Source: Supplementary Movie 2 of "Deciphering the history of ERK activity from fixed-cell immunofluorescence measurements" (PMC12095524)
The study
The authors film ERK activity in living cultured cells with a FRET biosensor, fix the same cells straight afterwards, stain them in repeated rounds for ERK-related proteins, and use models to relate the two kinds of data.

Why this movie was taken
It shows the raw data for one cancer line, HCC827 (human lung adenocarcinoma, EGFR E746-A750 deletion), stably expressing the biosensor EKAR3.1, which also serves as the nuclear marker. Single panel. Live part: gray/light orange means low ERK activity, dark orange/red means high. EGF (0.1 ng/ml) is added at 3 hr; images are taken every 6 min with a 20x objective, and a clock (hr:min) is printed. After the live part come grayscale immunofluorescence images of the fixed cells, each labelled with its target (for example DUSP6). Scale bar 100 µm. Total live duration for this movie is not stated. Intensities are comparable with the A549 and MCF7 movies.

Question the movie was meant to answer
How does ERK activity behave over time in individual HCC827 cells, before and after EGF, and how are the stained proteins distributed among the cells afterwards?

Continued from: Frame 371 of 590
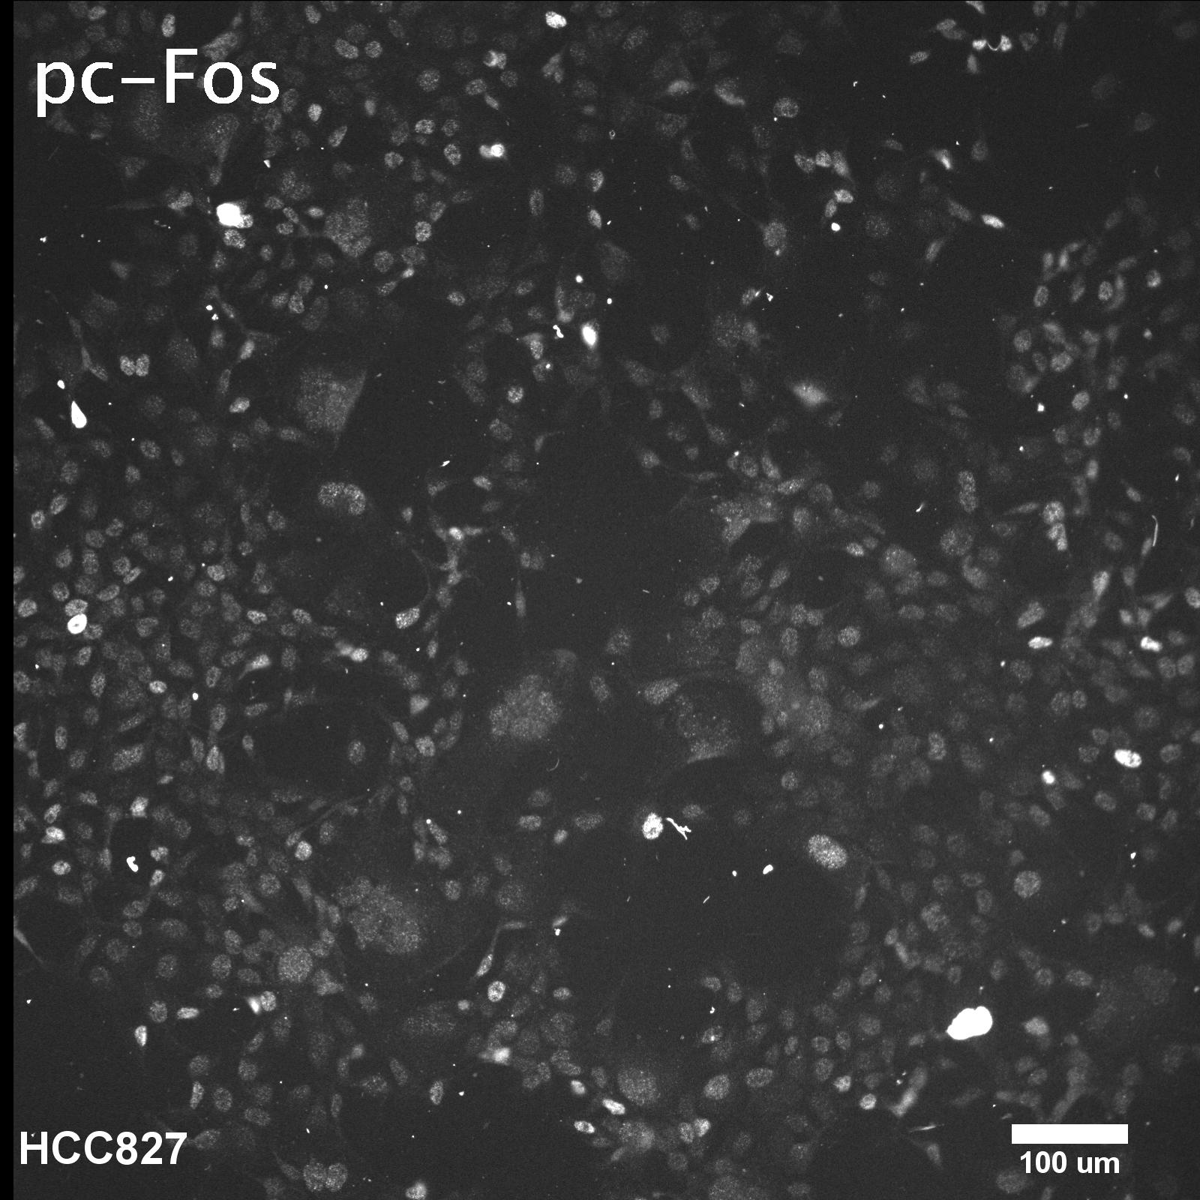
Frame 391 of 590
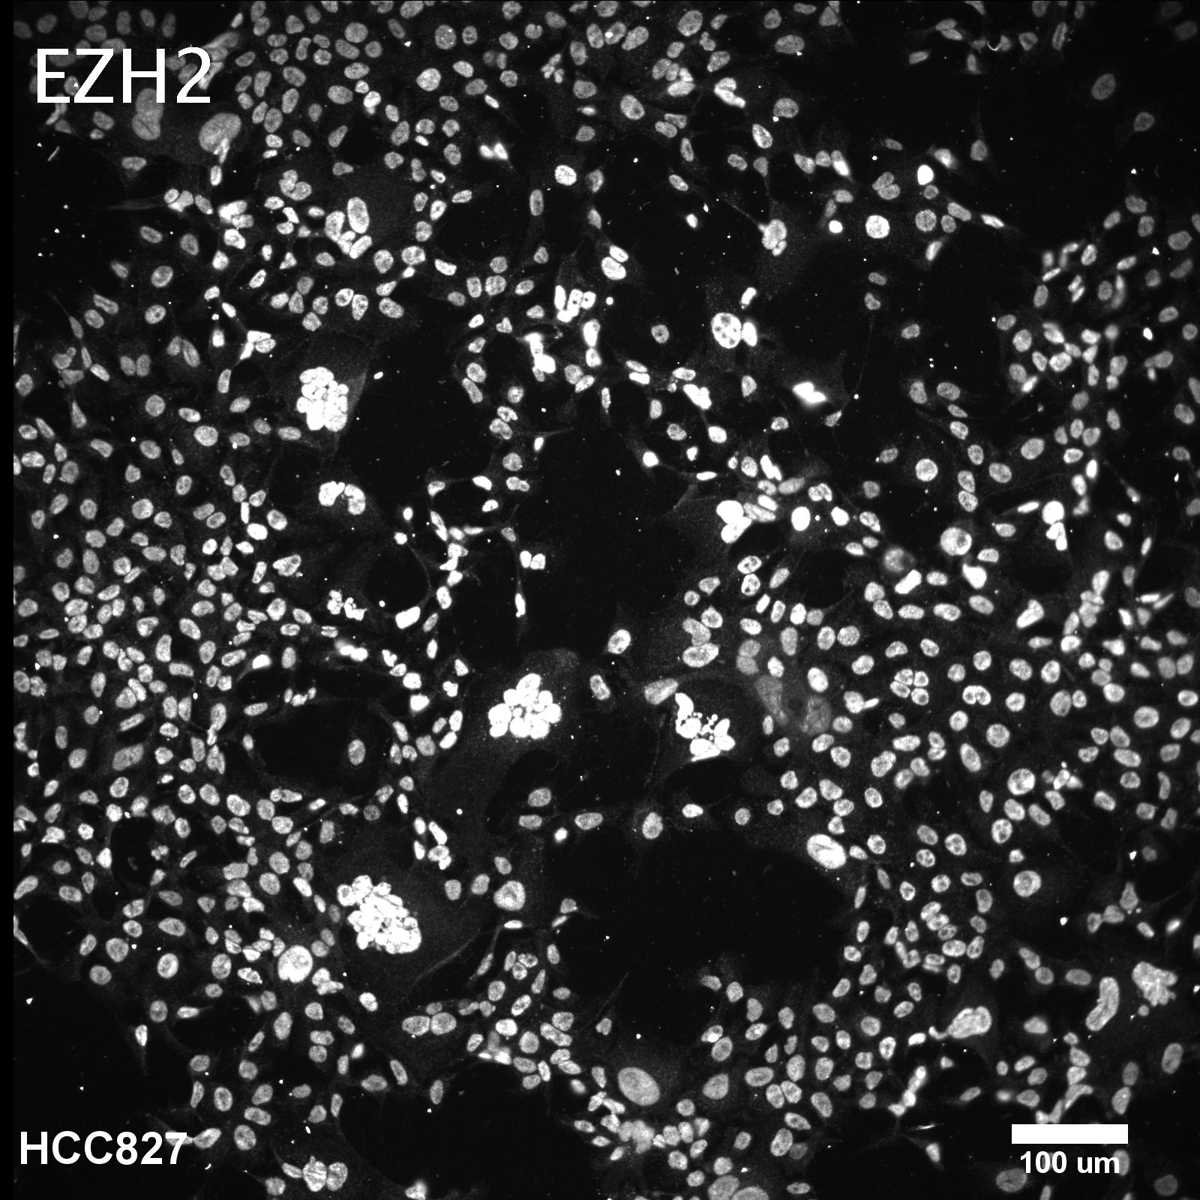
The cells now reveal their chromatin-repression machinery. EZH2, the methyltransferase of the PRC2 complex, fills nearly every nucleus, far more evenly than pc-Fos. In other work, E2F drives EZH2 in cycling cells and ERK can add to it, so this near-uniform expression probably reflects a largely proliferative population rather than recent ERK pulses; in followed cells it shows almost no relation to the sensor's final hours.

All three giants saturate although their ERK histories differ, and so does the multilobed cell right of the central giant, despite its dim pERK. Large total DNA content, repeated cell-cycle entry or stacking could explain this better than current ERK. EZH2 also resolves the lobes as clustered rounded bodies, with small fragments in the right-hand cell, supporting failed segregation. The large nuclei at the persistently low-ERK site are conspicuously dim, as for c-Jun though not for Fra-1, perhaps because they have left the cycle.

The lower-right nucleus that was intense for pc-Fos is ordinary here, so its brightness there was selective rather than general antibody trapping.

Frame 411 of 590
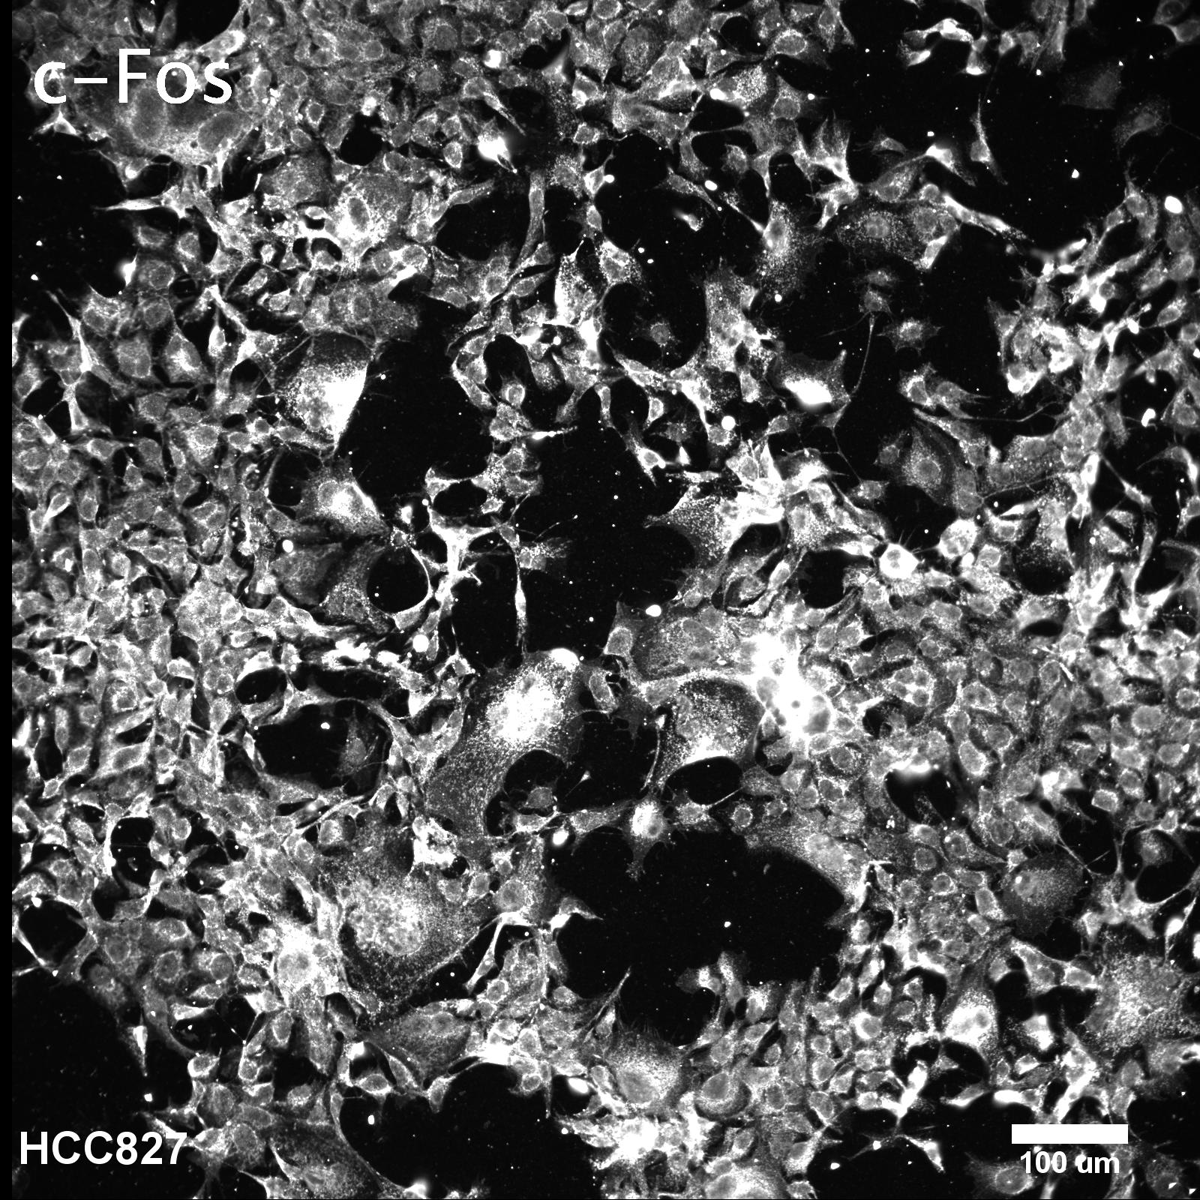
The cells show total c-Fos stain mostly outside their nuclei, as granules and bright borders, whereas pc-Fos was mainly nuclear. In other work, c-Fos import needs ongoing signalling and a cytoplasmic pool can associate with the ER, so cells may hold unphosphorylated c-Fos there. But c-Fos is normally scarce long after stimulation, so broad antibody binding is at least as likely. Many nuclei are dimmer than their surroundings, making this stain a poor readout of ERK history by itself.

The central giant has dense granules around its lobes that thin toward its periphery, as expected for a thick, organelle-rich centre. The multilobed cell to its right has a separate granular body.

At the persistently low-ERK site, dark ovals match the EZH2-dim nuclei inside intensely stained cytoplasm. This weakens my overlying-cell explanation: the pERK-bright patch probably belongs to that cell or pair, though its brightness across several stains still suggests thickness or nonspecific binding.

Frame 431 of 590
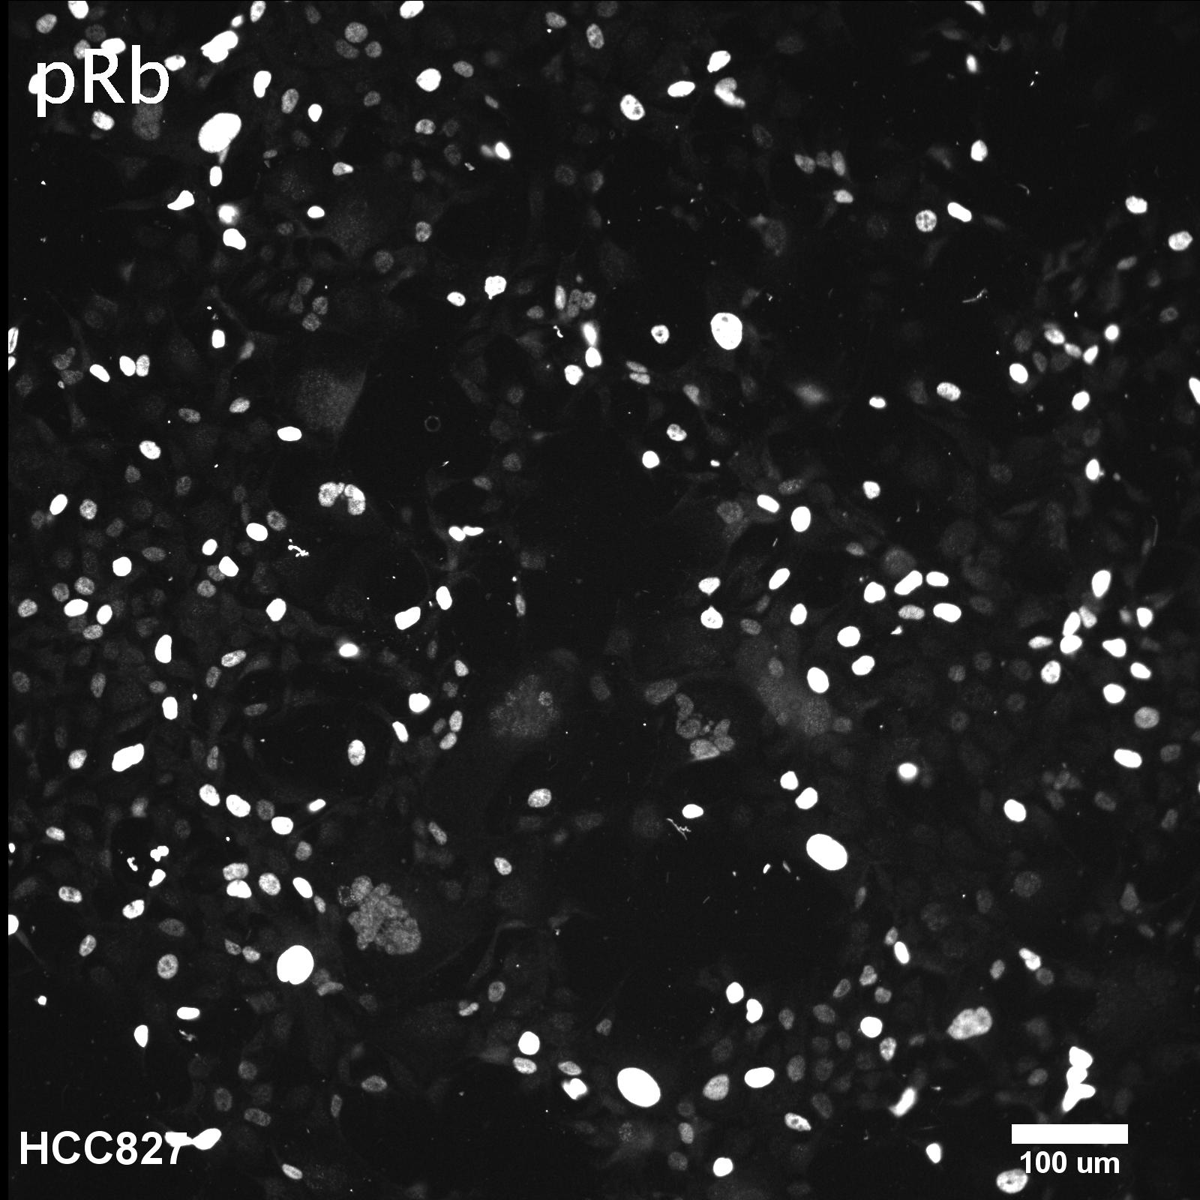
The cells are now split by cell-cycle commitment. In other work, ERK raises cyclin D, CDK4/6 and then CDK2 phosphorylate Rb, and the released E2F drives more CDK2 activity. That positive feedback makes the decision switch-like, which fits the pattern here: roughly a fifth of nuclei are strongly pRb positive and most are faint, often side by side, with some intermediates. Graded, pulsing ERK is probably converted into this sharper choice, since pRb itself follows the sensor only weakly. c-Myc predicts it better: across the field the two rise together (rank correlation about 0.6), fitting c-Myc as a driver of cycle entry or both as marks of the same cell-cycle state.

High ERK alone doesn't secure it. The central giant's lobes are barely positive despite hours of high sensor readings and abundant Fra-1 and c-Myc; the lower-left giant is only modest. Tetraploidy-type arrest through p53 or p21 could explain this, but it is not a rule for abnormal nuclei: the lobed, c-Myc-rich cell beneath the upper-left giant is clearly pRb positive although its ERK read low for hours. Size isn't the barrier either, since the large Egr-1- and pc-Fos-positive nucleus beside the lower gap is intense. The persistently low-ERK site shows only haze, supporting cycle exit.

I read too much into EZH2: its near-uniformity doesn't mean most cells are currently cycling, and it probably outlasts Rb phosphorylation.

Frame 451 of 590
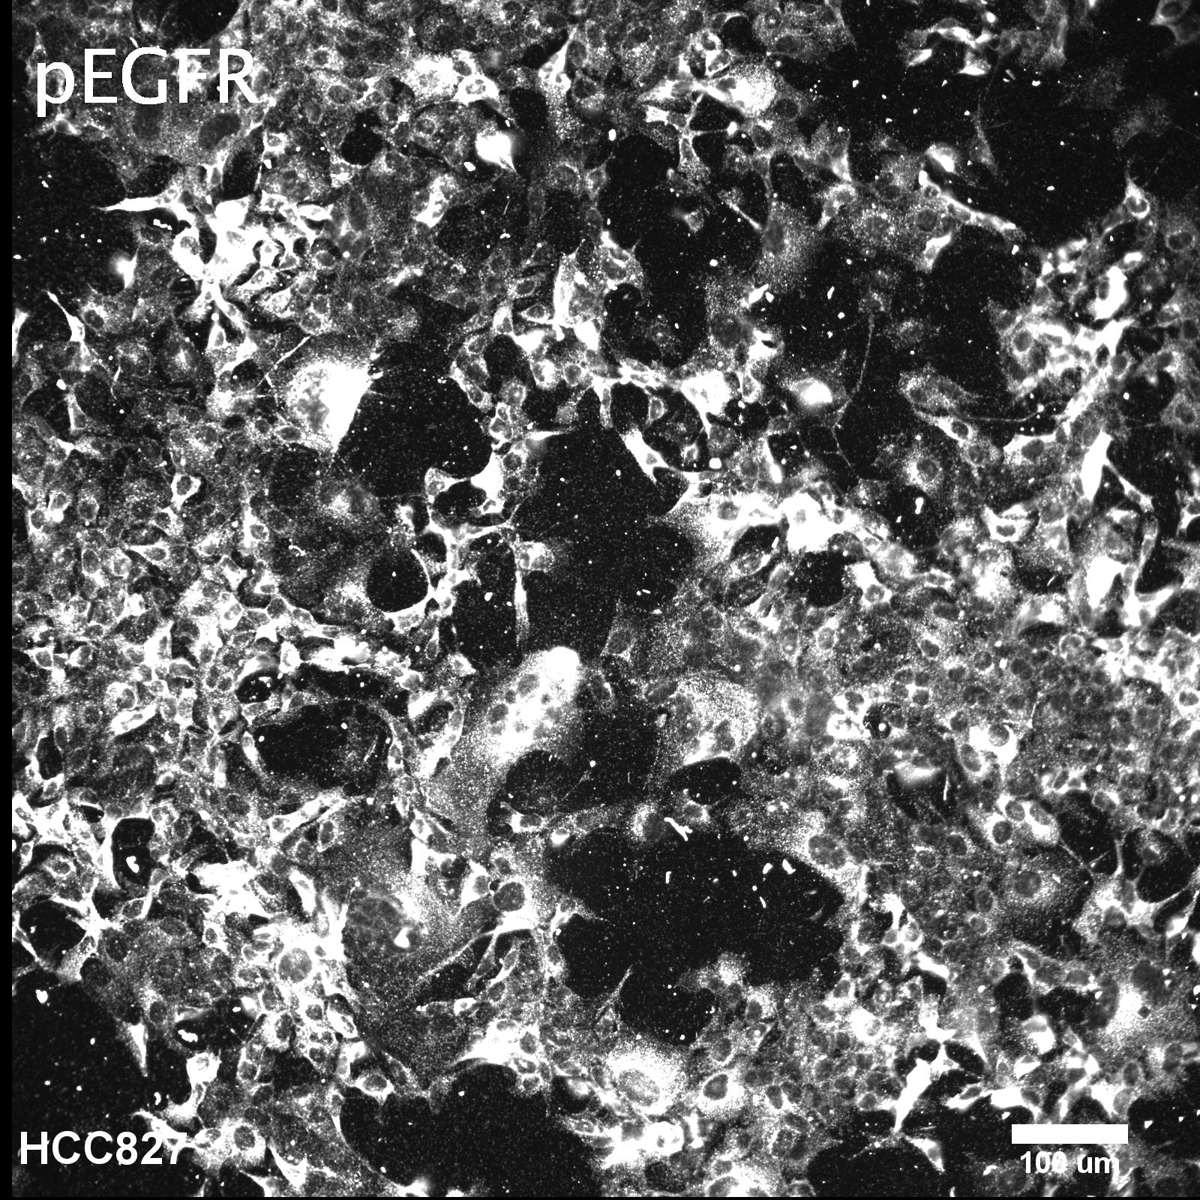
Phosphorylated EGFR shows the receptor at the top of the pathway engaged across almost the whole population, whereas pRb marked only a minority strongly. HCC827 cells are known to carry amplified mutant EGFR, so this broad signal probably reflects chronic receptor activity more than the small EGF dose hours earlier. The split therefore probably emerges largely downstream, through feedback and cell-cycle checkpoints, although receptor phosphorylation also varies.

pEGFR outlines cell borders and fills grainy cytoplasm while sparing most nuclei, as expected for surface receptor plus a pool in endosomes or the secretory pathway. Spindly cells beside gaps are often brightest, but their rounded shape concentrates membrane. The central giant is intense around its lobes, while the lower-left giant is dimmer and spread thin despite its long high-ERK spells, so pEGFR brightness doesn't predict ERK history.

The central giant's lobes are dark here, so thickness alone cannot explain their bright pERK; this partly restores my nuclear-retention idea, though nonspecific nuclear binding remains possible.

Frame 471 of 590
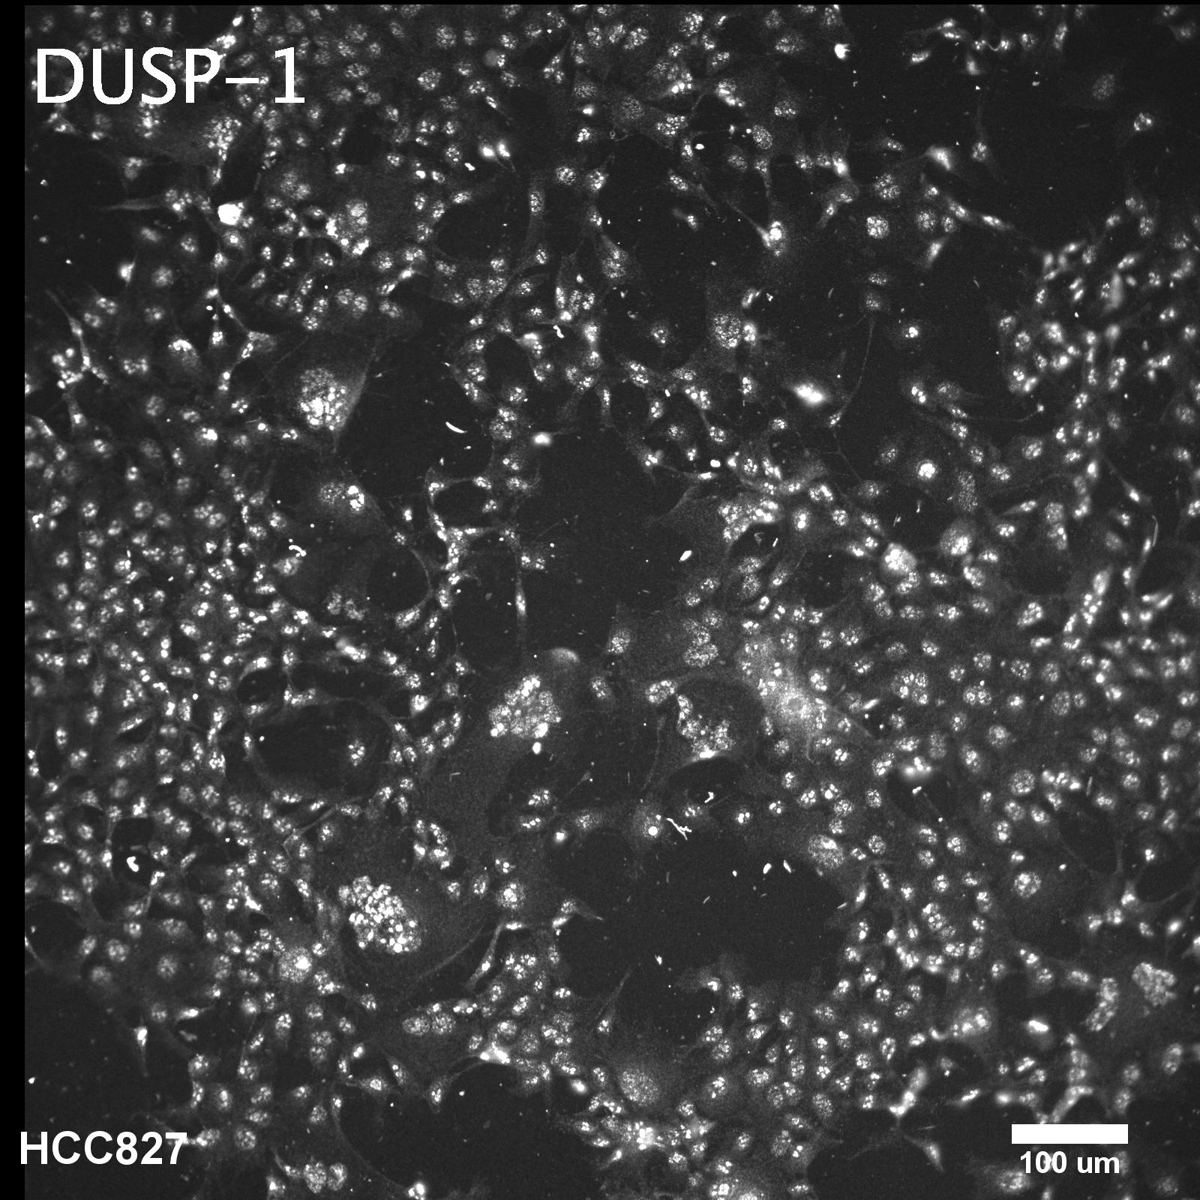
The cells now show DUSP-1, a mainly nuclear phosphatase that can reverse the activation of ERK, p38 and JNK. In other work its gene is induced early by ERK or stress, and ERK phosphorylation can slow the protein's rapid degradation. Almost every nucleus is positive here, unlike the selective Egr-1 pattern, so chronic signalling may maintain this brake broadly, without explaining which cells are ERK-low.

The signal forms several bright spots per nucleus, probably nucleoli, where Fra-1 and c-Jun left dark holes. Nucleolar antibody binding is a serious alternative, so total brightness may not measure functional DUSP-1. The lower-left giant's lobes are packed with spots despite its weak pEGFR; many lobes with many nucleoli would fit polyploidy without requiring more feedback.

At the persistently low-ERK site, staining spreads as cytoplasmic haze. That area was bright for several other targets too, so I would not credit DUSP-1 with keeping its ERK low.

